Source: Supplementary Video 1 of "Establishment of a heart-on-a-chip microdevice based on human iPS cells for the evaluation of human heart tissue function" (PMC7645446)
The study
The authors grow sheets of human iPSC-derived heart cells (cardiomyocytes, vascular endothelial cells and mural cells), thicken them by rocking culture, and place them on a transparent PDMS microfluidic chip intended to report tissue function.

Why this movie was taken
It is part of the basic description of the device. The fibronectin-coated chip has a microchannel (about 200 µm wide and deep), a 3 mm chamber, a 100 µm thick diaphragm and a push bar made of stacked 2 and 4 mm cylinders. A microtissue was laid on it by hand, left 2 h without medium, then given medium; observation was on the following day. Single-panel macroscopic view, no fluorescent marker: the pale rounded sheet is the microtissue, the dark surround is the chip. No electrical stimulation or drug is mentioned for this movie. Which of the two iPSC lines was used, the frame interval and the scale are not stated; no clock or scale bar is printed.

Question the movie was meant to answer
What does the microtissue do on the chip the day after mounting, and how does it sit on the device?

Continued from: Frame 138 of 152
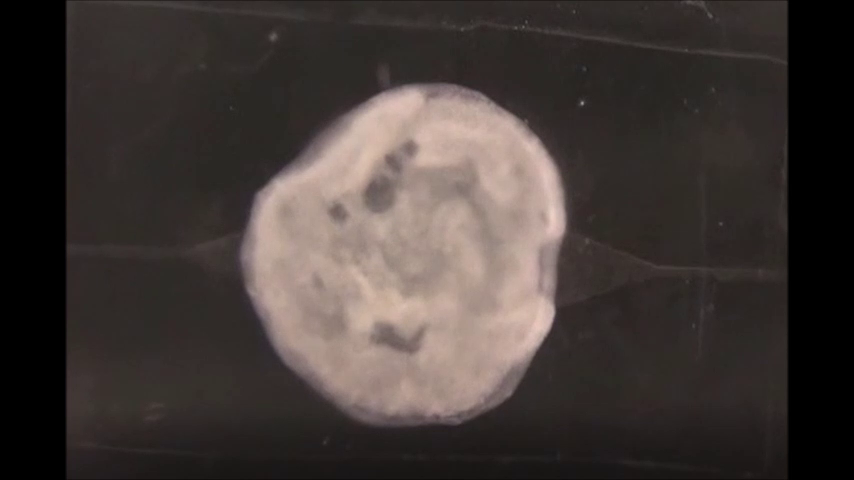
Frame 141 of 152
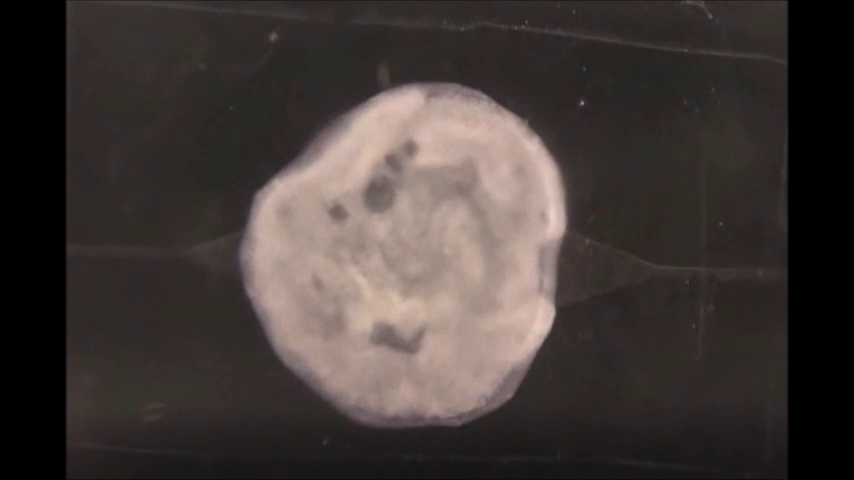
The fifth contraction is still developing and comes to its peak. The margin beside the channel mouth and the lower rim move out by another quarter of a percent of the sheet's width, and the rim on both sides of the notch follows by more, with the stretch between fold and notch moving for the first time in this beat. The irregular dark patch goes farther toward the lower rim. The outline is again about two percent larger in area than at rest, while the chip lines keep their place.

The cardiomyocytes are probably close to peak force, with calcium bound to troponin and cross-bridges cycling, before reuptake into the sarcoplasmic reticulum lets the matrix and PDMS recoil. The far rim again starts about one distinct picture after the near margin. That repeatable delay could be electrical spread across immature, slowly conducting tissue or uneven stiffness, and without the frame interval the two cannot be separated. The return inward has not started yet; by the earlier cycles it should come within the next several frames.

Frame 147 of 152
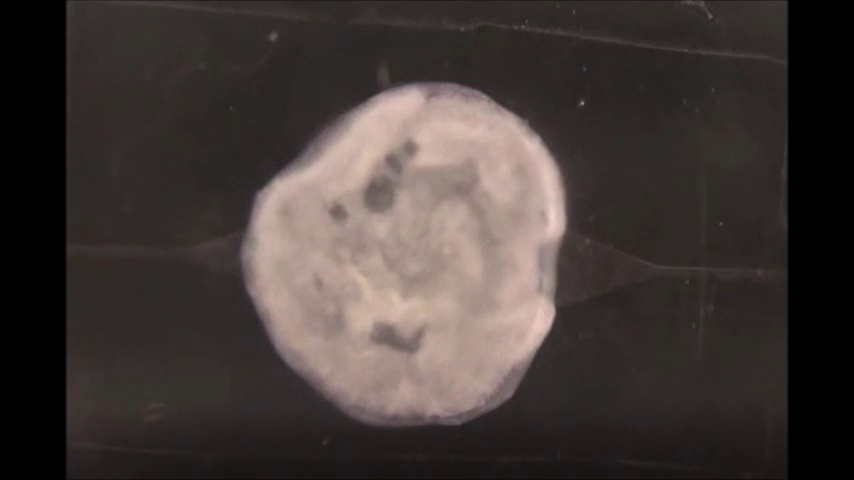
The microtissue has begun relaxing from its fifth beat, within the several frames I predicted. The margin beside the channel mouth starts inward by the middle of the interval and has come back by about half a percent of the sheet's width at the end. The lower rim follows by somewhat less, and the irregular dark patch slips back from it. The far rim between fold and notch peaks only now and is still near its outer position, while the chip lines stay put.

Cytosolic calcium is probably falling as SERCA and sodium-calcium exchange clear it, so cross-bridges detach and the strained matrix and PDMS draw the edge back. The near margin is about halfway home, so the fifth recovery is incomplete. The repeated cycle of step, short hold and return supports steady self-paced beating on the chip, but force on the push bar, diaphragm bending and fluid movement remain unseen.

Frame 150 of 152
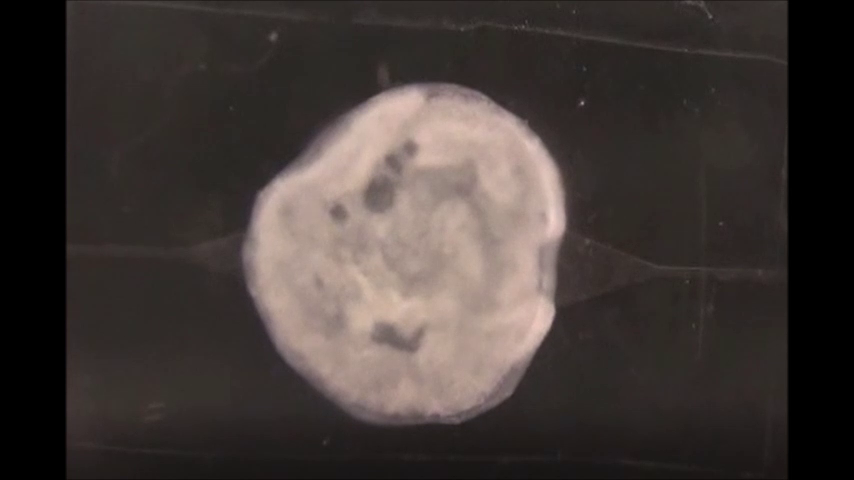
The microtissue is still relaxing from its fifth beat. The margin beside the channel mouth and the lower rim move inward by about another 0.3 percent of the sheet's width. The far rim between fold and notch, late as before, now comes back by a similar amount, and the irregular dark patch slips back with the lower rim. A small part of the outward displacement remains on every moving stretch, most on the far rim, so the recovery is not complete here. The chip lines hold.

This fits the falling phase of a twitch: cytosolic calcium is probably being cleared and the remaining cross-bridges are letting go as matrix and PDMS draw the sheet toward its resting outline.

Across the movie, five similar excursions at near-regular spacing make self-paced beating the best reading, and the tissue has stayed on the chip without lasting slip. Why the outline widens, and how much force reaches the push bar and diaphragm, remain unanswered.

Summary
The microtissue is a sheet of human iPSC-derived cardiomyocytes, endothelial cells and mural cells. In such tissue, self-generated action potentials spread through gap junctions, calcium release drives sarcomere shortening, and calcium reuptake lets matrix and elastic chip recoil. None of these steps is imaged here; the movie shows only the resulting shape.

The sheet beat five times. In each beat the margin beside one channel mouth and the lower rim stepped outward by about 0.9 percent of the sheet's width, and the far rim between fold and notch followed by about 0.5 percent, roughly one distinct picture later. At the peak the outline was about two percent larger in area. The outward steps began by frames 6, 36, 69, 102 and 135–138, peaked near frames 9, 39–42, 72–75, 108 and 141, and eased back by frames 15–18, 48–51, 81–84, 114–117 and beyond 150. Between them the sheet rested, most clearly at frames 18–33, 54–66, 87–99 and 120–132. The fold and the notch hardly moved, and the resting outline recovered after each of the first four beats; the fifth recovery was still incomplete at frame 150. The frame interval is unknown, so the beat rate cannot be given.

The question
The movie answers most of it. The microtissue sits on the chip as one cohesive, rounded sheet between the two channel mouths, probably covering the chamber, and stays in place throughout without visible slip, peeling or progressive curling. That part is clear in every frame.

It also beats regularly with no pacing mentioned: frames 36, 69–72, 102–105 and 138 show the outward steps, and frames 45, 81, 114 and 147 the returns. The movement is only a few pixels, but it is many times the jitter of the resting edge, the interior moves with it, and the chip lines and debris do not follow it. The movie does not show whether the push bar or diaphragm moves, whether fluid shifts in the channel, or how strong the adhesion is.

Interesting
The active phase appears to widen the outline. The quick step, slower return and longer rests make the outward position the active one, with fairly high confidence. Because opposite margins move apart, a rigid tilt or slide does not explain it alone. Contraction may flatten drooping or curled edges, so that they project farther out; confidence in that is low. Calcium imaging with side-view displacement tracking would test it, and blebbistatin should abolish the movement.

Motion is uneven: the fold and notch stay almost still, the channel-mouth margin and lower rim move most, and the far rim moves less and late. Differences in adhesion, thickness or cardiomyocyte density could cause this. I am confident of the pattern, but not its cause. Strain mapping followed by troponin, integrin and fibronectin staining, or remounting the sheet rotated, would separate tissue from chip effects.

The last four onsets recur every 33–34 frames, suggesting one dominant pacemaking region. Confidence is high for regularity and low for a single source. The far rim's delay of about three to four file frames repeats in these beats. It may be electrical spread, which in other iPSC-cardiomyocyte monolayers runs at about 9–11 cm/s [PMC7844414], or slower mechanical loading of a stiffer rim; without time and length scales it cannot be decided. Each distinct picture lasts about three file frames, so faster detail is lost. Voltage mapping of uncompressed, timed recordings would locate the origin, and the pacemaker-current blocker ivabradine would test one possible mechanism.

